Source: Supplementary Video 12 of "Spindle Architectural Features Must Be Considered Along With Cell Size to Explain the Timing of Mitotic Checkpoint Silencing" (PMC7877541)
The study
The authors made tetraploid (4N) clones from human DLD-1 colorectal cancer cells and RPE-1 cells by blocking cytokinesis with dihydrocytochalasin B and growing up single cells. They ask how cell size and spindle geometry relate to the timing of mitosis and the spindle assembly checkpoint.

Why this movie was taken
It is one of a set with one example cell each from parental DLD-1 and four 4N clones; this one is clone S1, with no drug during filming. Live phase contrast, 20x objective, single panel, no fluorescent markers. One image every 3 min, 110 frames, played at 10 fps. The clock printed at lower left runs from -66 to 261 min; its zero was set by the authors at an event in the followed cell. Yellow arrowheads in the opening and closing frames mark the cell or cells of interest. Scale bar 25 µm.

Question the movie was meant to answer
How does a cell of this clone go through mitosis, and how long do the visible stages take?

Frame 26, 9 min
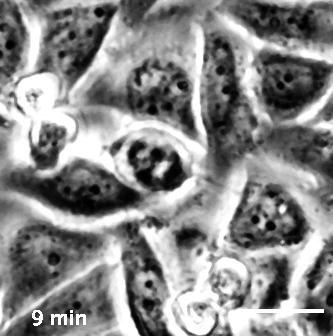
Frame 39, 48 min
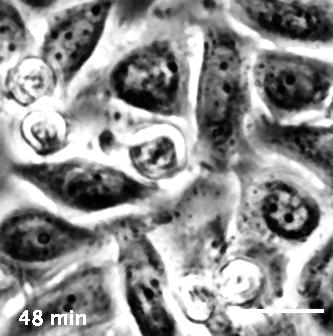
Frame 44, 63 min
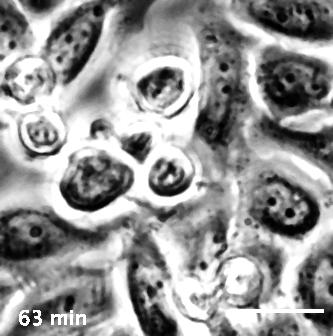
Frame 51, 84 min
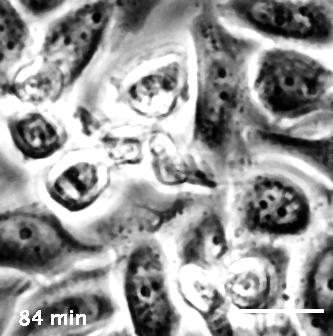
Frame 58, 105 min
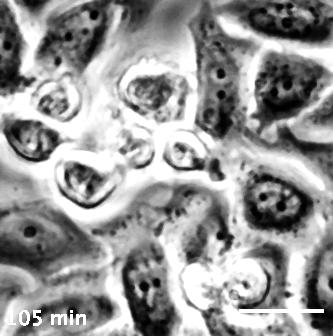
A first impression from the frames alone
A fragment shed at mitotic rounding stays active for about 2 h and may rejoin a daughter. Seen: the remnant left as the cell rounds (from 9 min) is a separate dark dot by 27 min. It stays compact to about 63 min, then becomes irregular and elongated (72-120 min). From 72 to 102 min the angular daughter repeatedly reaches toward it. At 138 min a fine line appears to join the two, and by about 147 min the dot is gone while vesicle-like material lies beside the daughter. The notes treated the remnant as stranded cytoplasm and the later vesicles as possible damage. Established: mitotic cells keep retraction fibres that guide respreading. Inference: this could be an anucleate cytoplast that keeps a working cortex and is later reabsorbed. If so, mitotic rounding in this large 4N cell sheds and recovers cytoplasm. Disintegration of the fragment is a simpler alternative.

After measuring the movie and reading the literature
Cytoplasm left behind by a dividing cell
When one cancer cell rounded up to divide it left a lump of cytoplasm about 4-5 micrometres across at its old tip, and one daughter had a visible thin link to the lump from cytokinesis on, but whether the daughter or a neighbouring cell ended up with it cannot be settled from this movie.

What cannot be claimed comes first. In this one cell, the return of the fragment to the daughter is not settled. From 120 to 138 min the body joins the daughter at a lower grey level than the upper neighbour in 7 of 7 frames, but from 141 to 150 min the neighbour is favoured in 4 of 4. No marker shows cytoplasmic continuity. Severing in metaphase cannot be tested either, because the gap is nearly saturated by the phase halo.

What is seen is firm. As the followed S1 cell rounds, its tapered left end leaves a dark lump on the cell's edge, which stands apart by 24 min. It is about 4-5 um across and drifts roughly 5 um by 60 min. So it comes from the cell and is not debris. At 63 min, as the daughters part, a fine line from the lump to the pointed left daughter becomes visible. Its joining grey level (204-226) is below that of a control path to another mitotic cell (241-254), with hand-chosen seeds. The lump then elongates, becomes round at 141 min and is replaced by a pale ring nearer the daughter. By 171 min a spike remains on her corner, and she later spreads over that side.

Of four sister movies with one followed cell each, one has a clear counterpart. In Video 15 (L2) a swelling moves about 25 um toward the mitotic cell in 27 min, and is no longer seen after it reaches the cell edge at cytokinesis. Three do not: the parental cell leaves nothing similar at any frame viewed, the S2 tail withdraws cleanly while dark bodies below that cell end against a neighbour, and the L1 tail stays thick and attached. That is 2 of 5 followed cells with a candidate. It says nothing about ploidy, and S1 is a small, not large, 4N clone.

The simplest reading is residual cytoplasm in a retraction-fibre swelling that the daughter is linked to and may reclaim. Flow, fusion or contraction as a cause is untested. Fibre-guided respreading and fibre severing in mitosis are known (PMC7614879), and mobile, reversible swellings are known on fibres of migrating cells (PMC9950420). Figure 3A shows the lump without comment; Figure 7 and the supplement captions found do not show it. What is left as new is only the possible recovery of a several-micron remnant after mitosis. A membrane marker with photoactivated cytosol in the fragment, scored in many cells, would decide between daughter, neighbour and loss.

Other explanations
(a) Taken up by, or mixed with, the upper mitotic neighbour, or broken up, with the ring a bleb: about 0.35 for the fate. For: a check at 141-150 min; a dark body of that neighbour lies beside it at 129-147 min; the neighbour blebs heavily. Against: the ring ends nearer the followed daughter.
(b) Truly severed cytoplast with its own working cortex that later re-fuses: about 0.1. For: wide metaphase gap and shape changes to 138 min. Against: a link is seen once the halo clears; pulling by the daughter or neighbours would change the shape too. A check cannot tell a hidden fibre from none.
(c) Debris or part of the flat cell below: about 0.05. Against: followed frame by frame from the retracting tip. A faint vertical line above it at 33-45 min runs over the flat cell and is unexplained.
(d) Drift, focus or splicing artefact: unlikely; cumulative shift up to ~12 px in the frames listed, and no zero-difference frames.

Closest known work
Nearest: PMC7614879 (opened; Ganguli 2023). Same: mitotic cells stay anchored by retraction fibres, daughters respread along them, and fibres can be severed. Differs: MCF10A; the passages read do not describe micron-sized cytoplasmic bodies left and recovered. It cites Dix 2018 and Lock 2018 (not opened).
PMC9950420 (opened; Dharan 2023): swellings on retraction fibres of migrating cells and tubes move along, coalesce, grow to several microns or shrink back. Same: mobile swellings as in Video 15. Differs: not mitosis.
PMC7619237 (opened): protrusions kept through division in elongated endothelial cells, like the tail in Video 14. Differs: no pinched remnant in the passages read.
Not opened: PMC4910015, PMC7521479, PMC7617726.
Left as new: only the possible return of a several-micron mitotic remnant to a daughter, seen as a candidate in 1 S1 cell and as a cleaner return to the dividing cell in 1 L2 cell.

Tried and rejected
Growth of the fragment as a sign of activity: rejected (threshold, halo, debris control varied). First tracker at grey <150 lost the object at 42 min and after 60 min. First gap measure used the whole frame and could detour; replaced by a bounded box. Tether cross-profile in Video 15 did not isolate the fibre. Ownership test went against the daughter at 141-150 min, so recovery was lowered from my first draft. Parental control at every frame: no remnant. Link to ploidy or size: not testable with one followed cell per clone.

